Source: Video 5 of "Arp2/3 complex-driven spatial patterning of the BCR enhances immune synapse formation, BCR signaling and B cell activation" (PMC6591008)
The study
The authors film mouse B cells touching antigen-presenting cells and test what the Arp2/3 complex, which nucleates branched actin, does in antigen gathering, B cell receptor signalling and activation.

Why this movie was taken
It is the Arp3-knockdown condition, paired with a control-siRNA movie (Video 4). A20 D1.3 mouse B-lymphoma cells, whose receptor recognises hen egg lysozyme (HEL), were transfected with Arp3 siRNA and dropped onto COS-7 cells carrying a membrane-bound HEL-GFP antigen. White is the GFP-tagged antigen on the COS-7 cell; neither the B cell nor its actin is labelled. Spinning disk confocal at the B cell-COS-7 contact site, 37°C, one image every 12 s, played at 10 frames per second (120X). Four representative cells are shown; the two frames seen each show one field, so they probably follow one another, with the clock (min:s) restarting, but this is not certain. The first frame reads 00:00, the last 14:24. No scale bar is visible in these frames.

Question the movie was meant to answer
How is the antigen signal distributed at the contact site, and does its arrangement change over time in Arp3-siRNA cells?

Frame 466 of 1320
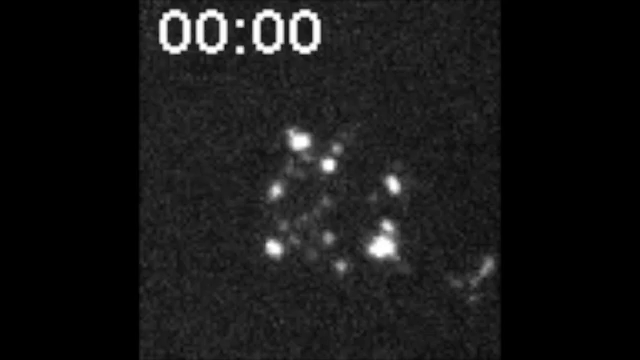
An A20 D1.3 B cell is pressed against a COS-7 cell that displays HEL-GFP in its membrane, and the B cell's HEL-specific receptors are gathering that antigen into microclusters. Because antigen bound to receptors is trapped and concentrated, each bright GFP spot probably marks a patch of engaged receptors, though the receptors, the B cell and its actin are all unseen. In B cells generally, branched actin nucleated by Arp2/3 drives probing protrusions and an inward actin flow. That flow, together with dynein motors on microtubules, helps microclusters merge and move into one central cluster, the mature immune synapse. This cell received Arp3 siRNA, which should deplete Arp2/3, so the test is whether its antigen can still be centralised.

At 00:00 gathering has already begun, so the clock's zero is not the first instant of contact. Antigen sits in about eight separate bright clusters of unequal size, most of them toward the edge of the presumed contact, with fainter puncta between them and no central accumulation. The largest clusters may already be products of merging. Scattered clusters are also expected early in a normal synapse, so this arrangement alone does not show a defect. The dim streaks well outside the group are probably antigen elsewhere on the COS-7 surface or at another contact.

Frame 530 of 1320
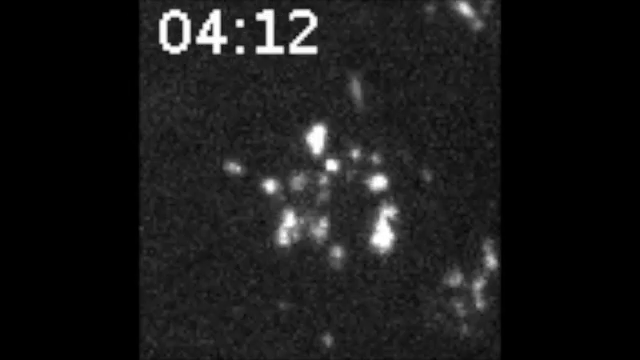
The Arp3-siRNA cell keeps collecting antigen and draws its clusters slowly closer, but it is not gathering them into one. Over about four minutes the main HEL-GFP clusters stay separate, while the area they outline shrinks by about a fifth. Most of them shift inward, one moves slightly outward, and none reaches a common centre. Receptor binding and local trapping therefore still work, and some inward movement remains, but it looks too slow or too poorly shared to carry microclusters together, as expected if depleted Arp2/3 leaves little branched-actin flow. A contracting contact could also tighten the ring.

The clusters are not frozen. The largest one loosens into several lobes by 02:48, then draws together again by 04:12, and the cluster across the contact from it stretches and becomes lobed, so local forces or exchange probably still rearrange antigen. Faint antigen between clusters also brightens into patches. From about 01:24, new antigen spots appear beyond the original group and strengthen, perhaps where the B cell is spreading or probing, though its edge is unseen. Four minutes could still be a delay rather than a failure.

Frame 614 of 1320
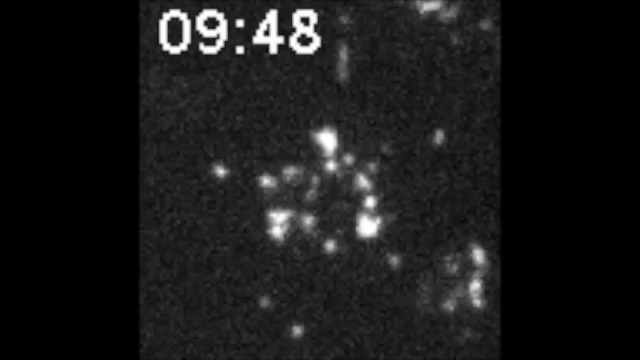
Nearly ten minutes in, the Arp3-siRNA cell still has not built a central antigen cluster, so its transport looks seriously impaired rather than just slow to start. Its main HEL-GFP clusters still ring a dim centre. The ring does keep tightening: it now encloses about a third less area than at 00:00, mainly because the clusters on one side move inward. Leftover Arp2/3, formin-made actin, myosin or dynein could be pulling, or the contact itself may be contracting.

Antigen also rearranges between neighbours. A lobe leaves the largest cluster by 05:12 and remains a separate spot between it and the next cluster, forming a short chain. The paired cluster opposite separates into two, then partly rejoins, while a small spot comes to nearly touch the top cluster. Binding and local pulling probably persist, but without a strong shared inward flow clusters in contact need not fuse.

Outlying spots persist and none has joined the main group. One that appears by 09:00 is already about a quarter closer to the largest cluster by 09:48, so if these spots belong to this cell, delivery from the periphery is slow rather than absent.

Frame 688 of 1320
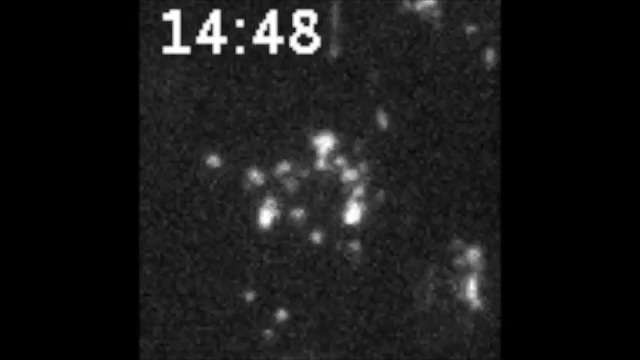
The Arp3-siRNA cell can still pull antigen together locally, but after almost 15 minutes it has not made a single central cluster. Two outlying HEL-GFP spots on the same side travel inward, further than the small drift shared by the whole pattern. One is beside the largest cluster by about 12:24 and stays separate, while the other is still approaching at 14:48. Delivery from the periphery is slow and one-sided. If this cell holds those spots, residual Arp2/3, formin-made actin with myosin, or dynein could be pulling them. Movement of the COS-7 membrane is also possible.

Neighbouring clusters merge only partly. The lobed pair condenses into one compact cluster, and the chain opposite closes up into a nearly continuous arc by 14:00. The ring goes on shrinking, to a little over half the area it enclosed at 00:00, yet its centre stays dim and its main clusters remain apart. The contact therefore draws in without the antigen meeting. That fits a weakened contact-wide actin flow, or slow contraction of the contact without one, though only the control can show how abnormal this is.

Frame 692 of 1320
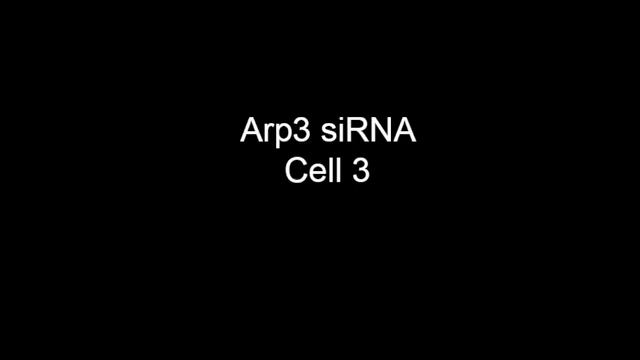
No antigen movement can be read here: the movie has moved to a title for a third Arp3-siRNA cell, so the loss of HEL-GFP signal is a change of recording, not antigen uptake or dispersal. The title also supports the idea that the four cells are shown one after another, which makes the cell followed so far probably cell 2.

That cell was last seen at 14:48 with its antigen still in several separate clusters around a dim centre. Whether it would have centralised antigen later is unknown, so a very long delay remains possible. The third cell is an independent test. If its microclusters also persist apart, depleted Arp2/3 becomes a more likely cause than one cell's peculiarity. If they centralise, uneven knockdown or normal cell-to-cell variation would be plausible, since Arp3 level is not visible in individual cells.

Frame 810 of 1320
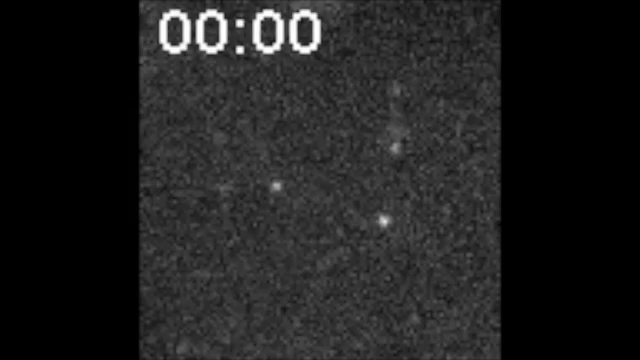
The third Arp3-siRNA cell appears to be caught at an earlier stage of antigen gathering than cell 2, with its receptors only starting to trap HEL-GFP. At 00:00, three small, well-separated antigen spots stand out from a weak background. One has a diffuse antigen patch beside it and a fainter spot beyond, perhaps antigen being captured there. There are no large or lobed clusters like those cell 2 had at its own 00:00, and no central accumulation.

The spots are probably first microclusters, formed where B cell protrusions touched the COS-7 membrane, but some could be pre-existing HEL-GFP aggregates, since the B cell and its edge are unseen. The sparse signal might also mean that this COS-7 cell displays less antigen, so the low count cannot be blamed on Arp3 loss.

This early start should allow formation of new microclusters to be followed separately from their movement: knockdown could weaken probing, inward transport or both.

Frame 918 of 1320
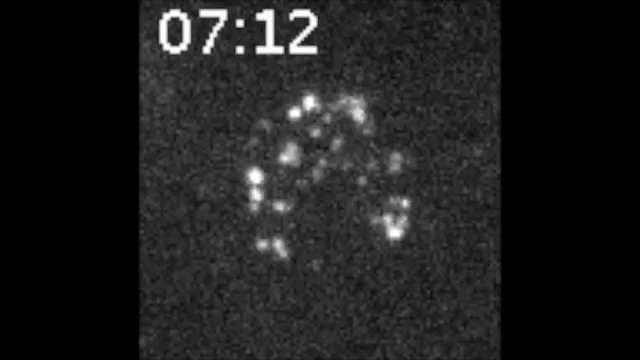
The third Arp3-siRNA cell gathers antigen quickly but does not carry it to the centre, so capture and transport come apart more clearly than in cell 2. From three faint spots, it builds about eight clusters by 01:12 and a bright, loose ring by 02:24. New clusters then keep appearing, while the ring widens until about 05:00, perhaps as the B cell spreads, and narrows only slightly by 07:12. This rapid rise makes scarce antigen or pre-existing aggregates poor explanations for the sparse start, though the contact settling into the focal plane could add to it.

The largest lower cluster does not stay consolidated. It grew from an original spot, is compact at 02:24, breaks into lobes by 03:36, stretches along the edge, then partly regathers by 07:12. Weak puncta accumulate inside one half of the ring, but do not build a central cluster. Local forces probably pull on receptor-bound antigen without a coordinated inward flow. The repeat in a second cell strengthens the case for Arp3 loss, pending the control.

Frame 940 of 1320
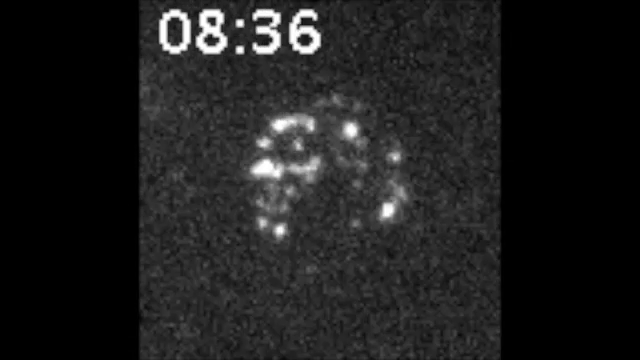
The third Arp3-siRNA cell now consolidates its antigen and draws it modestly inward, so its transport is weak rather than absent. The lobed cluster that grew from an original spot becomes compact by 07:36 and then shifts inward, and the diffuse cluster near the top of the contact condenses into one bright spot by 08:36, leaving faint puncta behind. Clusters at the top and bottom approach each other, so the ring shortens by nearly a third along that axis, while the sides move in much less. Consolidation is therefore possible here, but slow and, as the earlier break-up showed, reversible.

Two edge clusters also merge by 07:48 and link with antigen already inside the ring, forming a bar that reaches toward the centre by 08:24. Nearby, another cluster disperses into weaker puncta. Residual Arp2/3, formin-made actin with myosin, or dynein could be pulling; contraction of the B cell contact is another possibility. The centre still holds no dominant cluster.

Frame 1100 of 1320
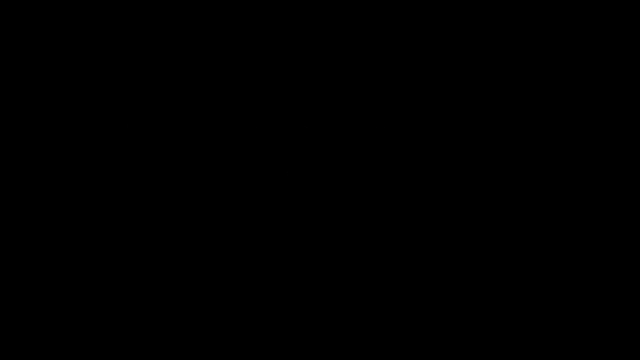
The third Arp3-siRNA cell delivers a little antigen to the middle of its contact but cannot build it into a central cluster, and its earlier tightening reverses. The bar that had reached inward breaks from the edge by 09:00 and leaves a faint HEL-GFP patch near the centre, which persists to the last recorded time point, 11:12, much weaker than the brightest clusters around it. So some inward movement gets through, but most antigen stays peripheral.

Consolidation also remains local and reversible. Two neighbouring lower clusters draw together into one lobed cluster by 10:12, then part again by 10:36, one piece moving outward. The upper arc condenses into a compact spot, while the cluster from an original spot dims and loosens into a ring of weak puncta. After 10:00 the pattern spreads sideways by about a quarter, undoing much of the gathering. Residual actin forces may be pulling on clusters without a sustained contact-wide flow; renewed spreading of the B cell, movement of the COS-7 membrane, receptor-antigen exchange or small focal shifts could also contribute.

The recording then passes to cell 4, and the present blank frame shows no antigen. It says nothing about antigen loss, and what cell 3 did after 11:12 is unknown.

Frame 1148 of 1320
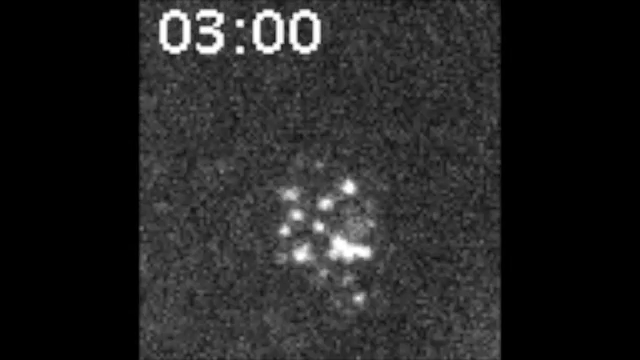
The fourth Arp3-siRNA cell is filmed from near its first contact, and it traps antigen quickly across a widening area. At 00:24 there is one HEL-GFP spot, probably where a B cell protrusion first engaged the COS-7 membrane. It grows into a bright elongated cluster by 01:00, as faint antigen appears to one side. By 02:36 about ten clusters have sharpened from diffuse patches on several sides, so knockdown leaves enough spreading and receptor binding to start gathering, though perhaps not at the normal rate.

Early transport also occurs. Between 02:36 and 03:00, several edge clusters move inward and the group tightens, while the original cluster joins its neighbour into a lobed mass. Residual Arp2/3, or formin-made actin with myosin, could be pulling, or the contact itself may be contracting. This dominant cluster lies off-centre near the first contact site, so its size probably reflects an early start and local fusion rather than central delivery. Whether the tightening continues is the test.

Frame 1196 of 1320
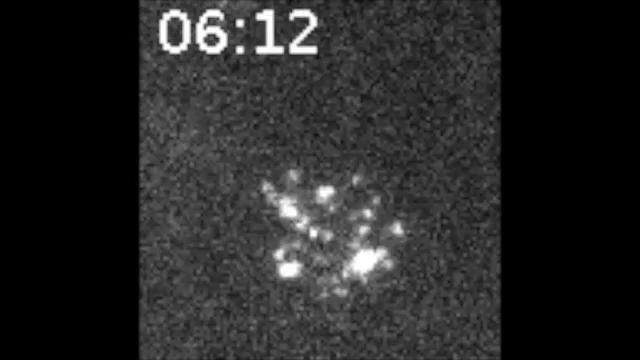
The fourth Arp3-siRNA cell keeps capturing antigen, but its early tightening does not last: the contact spreads and the clusters move apart. Until 04:12 local gathering works. The lobed cluster on one lower edge compacts and meets the dominant cluster, with weaker antigen bridging them around 04:00, but the two do not fuse. They then separate, almost doubling their spacing by 06:12, as both shift outward and the antigen pattern widens sideways. Whatever pulled inward, whether residual Arp2/3 flow or contraction, was therefore not sustained; spreading of the B cell or movement of the COS-7 membrane may be carrying clusters outward.

Small antigen clusters multiply meanwhile, so capture outpaces merging. A strand briefly links the dominant cluster to the contact edge at 04:36 and is gone by 04:48, perhaps antigen held along a B cell protrusion. By 06:12 a chain of clusters reaches inward from the opposite edge, yet the middle holds only weak puncta. This is the third cell followed with persistent scatter, strengthening the case for Arp3 loss.

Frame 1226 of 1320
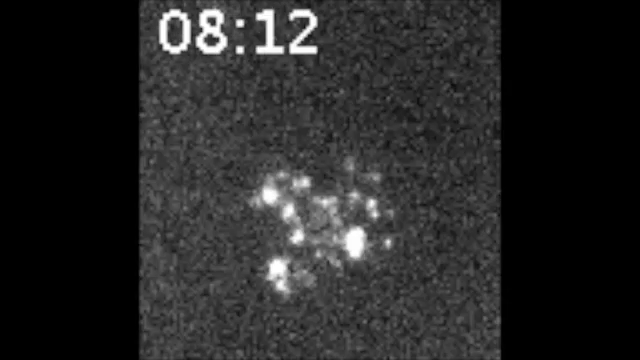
The fourth Arp3-siRNA cell concentrates antigen within individual clusters, but still does not bring the clusters together. The dominant cluster retracts its arms and becomes compact by 08:00. It also moves in from the lower edge, though part of this shift is shared by the whole pattern and so may be cell or COS-7 movement. Its lower neighbour absorbs a satellite by 07:00, stays as far away as before, then becomes lobed again by 08:12.

Other antigen is continually reorganised. The chain reaching inward loosens around 07:00; weak puncta then condense into a compact cluster by 08:00, but the rebuilt chain lies toward the side rather than advancing to the middle. A bright cluster near the top breaks into weaker patches.

Faint antigen now occupies the middle, without a central cluster. Residual Arp2/3, or formin-made actin with myosin, probably supplies local pulling, while inward flow remains too weak or poorly coordinated to gather these pieces.

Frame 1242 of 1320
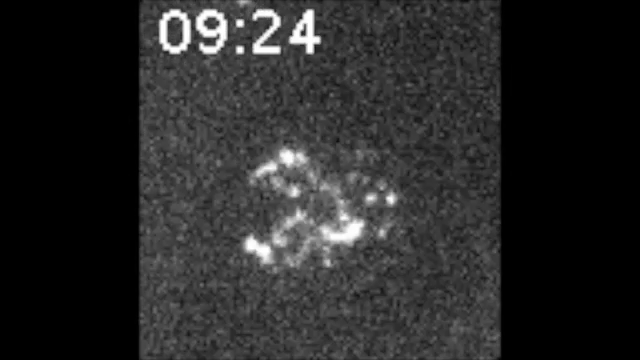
The fourth Arp3-siRNA cell now pulls its compact antigen clusters out into arcs and strands, so the recent concentration was temporary and has not led to centralisation. Most of this happens in under a minute. The dominant HEL-GFP cluster elongates slightly by 08:36, becomes lobed by 09:00, and is a crescent by 09:12, with one arm reaching inward. The cluster in the side chain opens into a thin strand, and the upper-edge cluster spreads into an arc. Faint antigen links some of these pieces around dim patches.

Such fast stretching suggests local forces on receptor-bound antigen, perhaps from formin-made actin with myosin or residual Arp2/3. The dim patches could be places where the two membranes separate or antigen is excluded, though changing membrane shape or focus could also contribute.

The lower neighbour splits by 09:12, then its halves touch again farther out. Much of the pattern drifts together, so only the inward-reaching arm hints at delivery; the cell still lacks a central cluster.

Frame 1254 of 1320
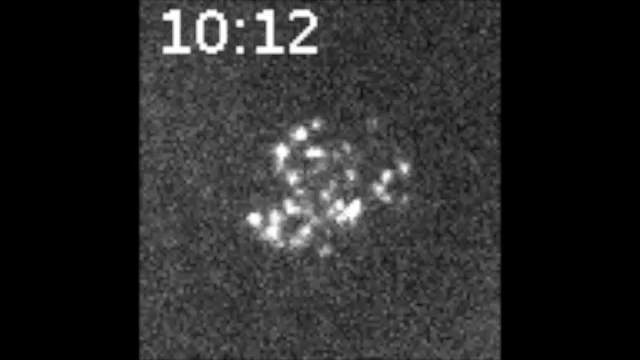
The fourth Arp3-siRNA cell breaks its stretched antigen back into many compact clusters, so pulling is again followed by local condensation rather than delivery to one centre. The strand joining the upper arc to the dominant cluster is sharpest at 09:36. By 09:48 it has broken into a short bar and puncta, and the bar brightens by 10:12. The inward-reaching arm I noted earlier therefore leaves only small spots near the middle.

The dominant crescent straightens, and the antigen along its inner end resolves into separate puncta by 10:00, leaving a smaller lobed cluster. A spot just beyond its other end moves outward to the side group, and may be a fragment of it.

Local tension, perhaps from formin-made actin with myosin, probably breaks the strands, while receptor-bound antigen regathers over short distances. Retracting membrane folds or a sharper focus could contribute. Most clusters drift together, so that shared motion is probably cell or COS-7 movement, not centralisation.

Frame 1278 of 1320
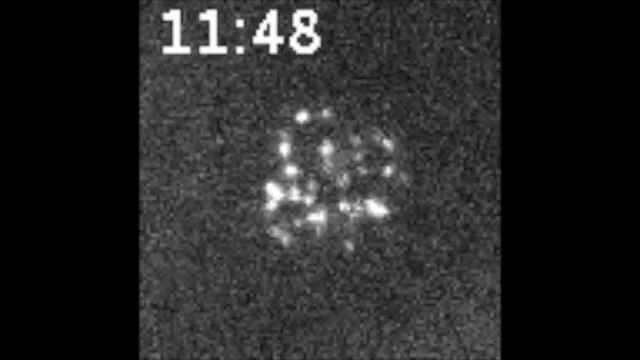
The fourth Arp3-siRNA cell pulls in the two sides of its contact, but antigen collects along a rounder rim rather than at the centre. By 11:00 the outlying side group and the outermost lower clusters have moved closer together, narrowing the pattern by about a fifth while its height barely changes. Contraction of the B cell contact could do this, as could movement of the COS-7 membrane.

Within that rim, gathering stays local. A ring of antigen on one lower edge opens: its outer part condenses into one bright cluster by 11:00, its inner part into a second, and a faint strand is left behind. The dominant cluster compacts but moves outward, trailing weak puncta inward. These puncta and the second cluster form a row across the lower contact until 11:24, which gaps by 11:48 as the bright cluster becomes lobed again.

Opposing motions argue against one contact-wide inward flow. Leftover Arp2/3, or formin-made actin with myosin, is probably pulling locally; the middle holds only faint antigen.

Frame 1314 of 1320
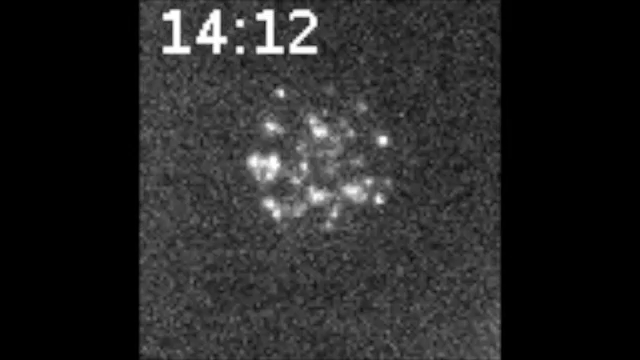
The fourth Arp3-siRNA cell ends much as it has behaved throughout: at 14:12 its antigen is still scattered, with local pulling in opposite directions and only a faint haze in the middle. On one side, the chain reaching inward breaks up by 12:36, and its pieces regather as a band along the rim by 13:24. The band then splits, and its upper part condenses into a lobed cluster that moves outward by 14:12.

Across the contact, the dominant cluster becomes lobed from 13:00 and stretches inward by 13:48. Most of its antigen then lies closer to the lower-middle cluster, roughly halving their spacing since 13:24 and leaving a small spot at the edge. This late, one-sided delivery shows that inward force remains, probably from residual Arp2/3 or formin-made actin with myosin, but it is not shared across the contact.

All three cells followed kept peripheral clusters. In the paired control-siRNA movie, all four cells gather about 90% or more of their clustered antigen into one or two touching masses within 5 to 11 minutes, so this scatter is not simply how these contacts look, and it fits a role for Arp2/3 in centralisation.

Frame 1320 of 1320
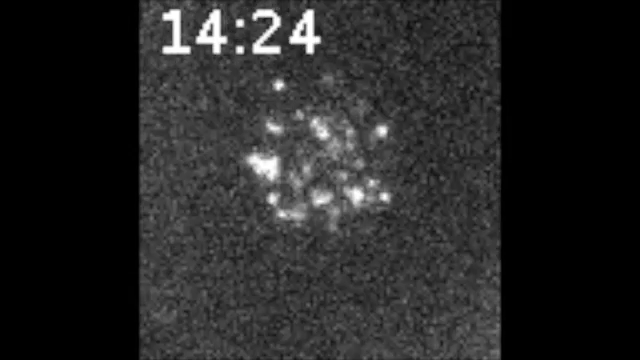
In its last 12-second step, the fourth Arp3-siRNA cell again condenses antigen locally without bringing it to the centre. The lobed cluster on one side fills in to a compact wedge that stays at the rim. Just below it, an elongated cluster divides: one part becomes a separate spot, while the other appears to join a faint neighbouring patch to form a short bar. Receptor-bound antigen can therefore still be split and regathered within seconds, probably by residual Arp2/3, or by formin-made actin with myosin, although a slight focal change could alter these outlines.

The dominant cluster tightens but does not fuse with the lower-middle one, so the late inward delivery has not continued to merger. Two upper edge spots shift upward while most other clusters barely move, and the middle keeps only weak puncta. At 14:24 the antigen remains scattered. Local clustering thus outlasts any contact-wide gathering here, but this movie cannot show the downstream effect on receptor signalling or whether centralisation would come later.

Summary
An A20 D1.3 B cell uses its receptors to trap HEL-GFP on a COS-7 cell, forming microclusters. In B cells, Arp2/3-nucleated branched actin drives an inward flow that moves and merges microclusters into a central synapse [PMC8318000]. After Arp3 siRNA, the three cells followed still captured antigen but did not centralise it. Cell 2 began with about eight clusters at 00:00 and kept most of them around a dim centre until 14:48, although the ring slowly shrank to a little over half its area and two outlying spots moved inward. Cell 3 went from three spots to about eight clusters by 01:12, formed a ring by 02:24, tightened by 08:36, then spread again, with only a faint central patch at 11:12. Cell 4 grew from one spot at 00:24 to about ten clusters by 02:36 and tightened briefly. It then spread, stretched its antigen into arcs by 09:24, regathered it into compact clusters, and remained scattered at 14:24. Local pulling and slow contraction therefore persist, without sustained contact-wide transport. Residual Arp2/3 or formin-made actin could supply them. In A20 cells, Arp2/3 inhibition enlarges the formin-made actomyosin arcs, though myosin inhibition reportedly did not block antigen centralisation in that line [PMC9142150].

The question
In cells 2 to 4, antigen sits in several separate, mostly peripheral clusters. Their arrangement changes continually through splitting, stretching, partial merging and small inward or outward moves, but no dominant central cluster forms within the recorded 11 to 15 minutes: see frames 466 and 688 (cell 2), 810, 918, 940 and 979 (cell 3), and 1148, 1242 and 1320 (cell 4). At the end the two largest clusters hold only about 40 to 60% of the clustered antigen. Cell 1, not covered in the notes, goes further: scattered at 05:12, by 14:36 it has an irregular, elongated mass near the middle holding about two thirds of its clustered antigen, with separate clusters around it (frames 199 and 340). So the defect varies, and a long delay is a better description than total failure for at least this cell. In the control-siRNA movie (Video 4), all four cells collect about 90% or more into one or two touching masses within 5 to 11 minutes; more than 90% in one or two central clusters is a published criterion for a mature synapse [PMC8076898]. The contrast supports a role for Arp2/3, and cells treated with the Arp2/3 inhibitor CK-666 (Video 7) also stay scattered. Arp3 levels, a rescue and more cells are still needed to attribute each cell's behaviour to Arp3 loss.

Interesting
1. Large clusters reversibly break up and regather, as in cell 3 between 02:24 and 07:36. Opposing local forces may act on loosely linked receptor-antigen complexes. I am confident of the shape changes, but not of the cause, because focus could contribute. Imaging receptor, F-actin and antigen together in volume, with formin or myosin inhibition, would test this.

2. Cell 4 stretches antigen into crescents and strands within about a minute near 09:00, and they break into puncta by 10:00. Antigen may be pulled along membrane folds, or under tension. The sequence is fairly clear; the mechanism is a guess. Label both membranes, and measure force with tension probes.

3. Cell 4's early tightening (02:36 to 03:00) reverses as the contact spreads, and cell 3's tightening (07:12 to 08:36) reverses after 10:00. Knockdown might impair sustaining inward flow more than starting it. My confidence is low, since these are two cells and COS-7 movement could contribute. Track actin flow and microclusters relative to both cell outlines in many control, knockdown and Arp3-rescued cells.

4. Antigen signal at the contact falls by about 20 to 45% from its early peak in all four Arp3-siRNA cells, whereas in control cells it mostly rises or holds. If exposure was the same, bleaching alone would not explain this; scattered clusters may retain or recruit less antigen, or some may be taken up. Confidence is moderate for the trend and low for the cause, because display scaling and bright-pixel saturation differ. Quantify raw images with an uptake reporter.

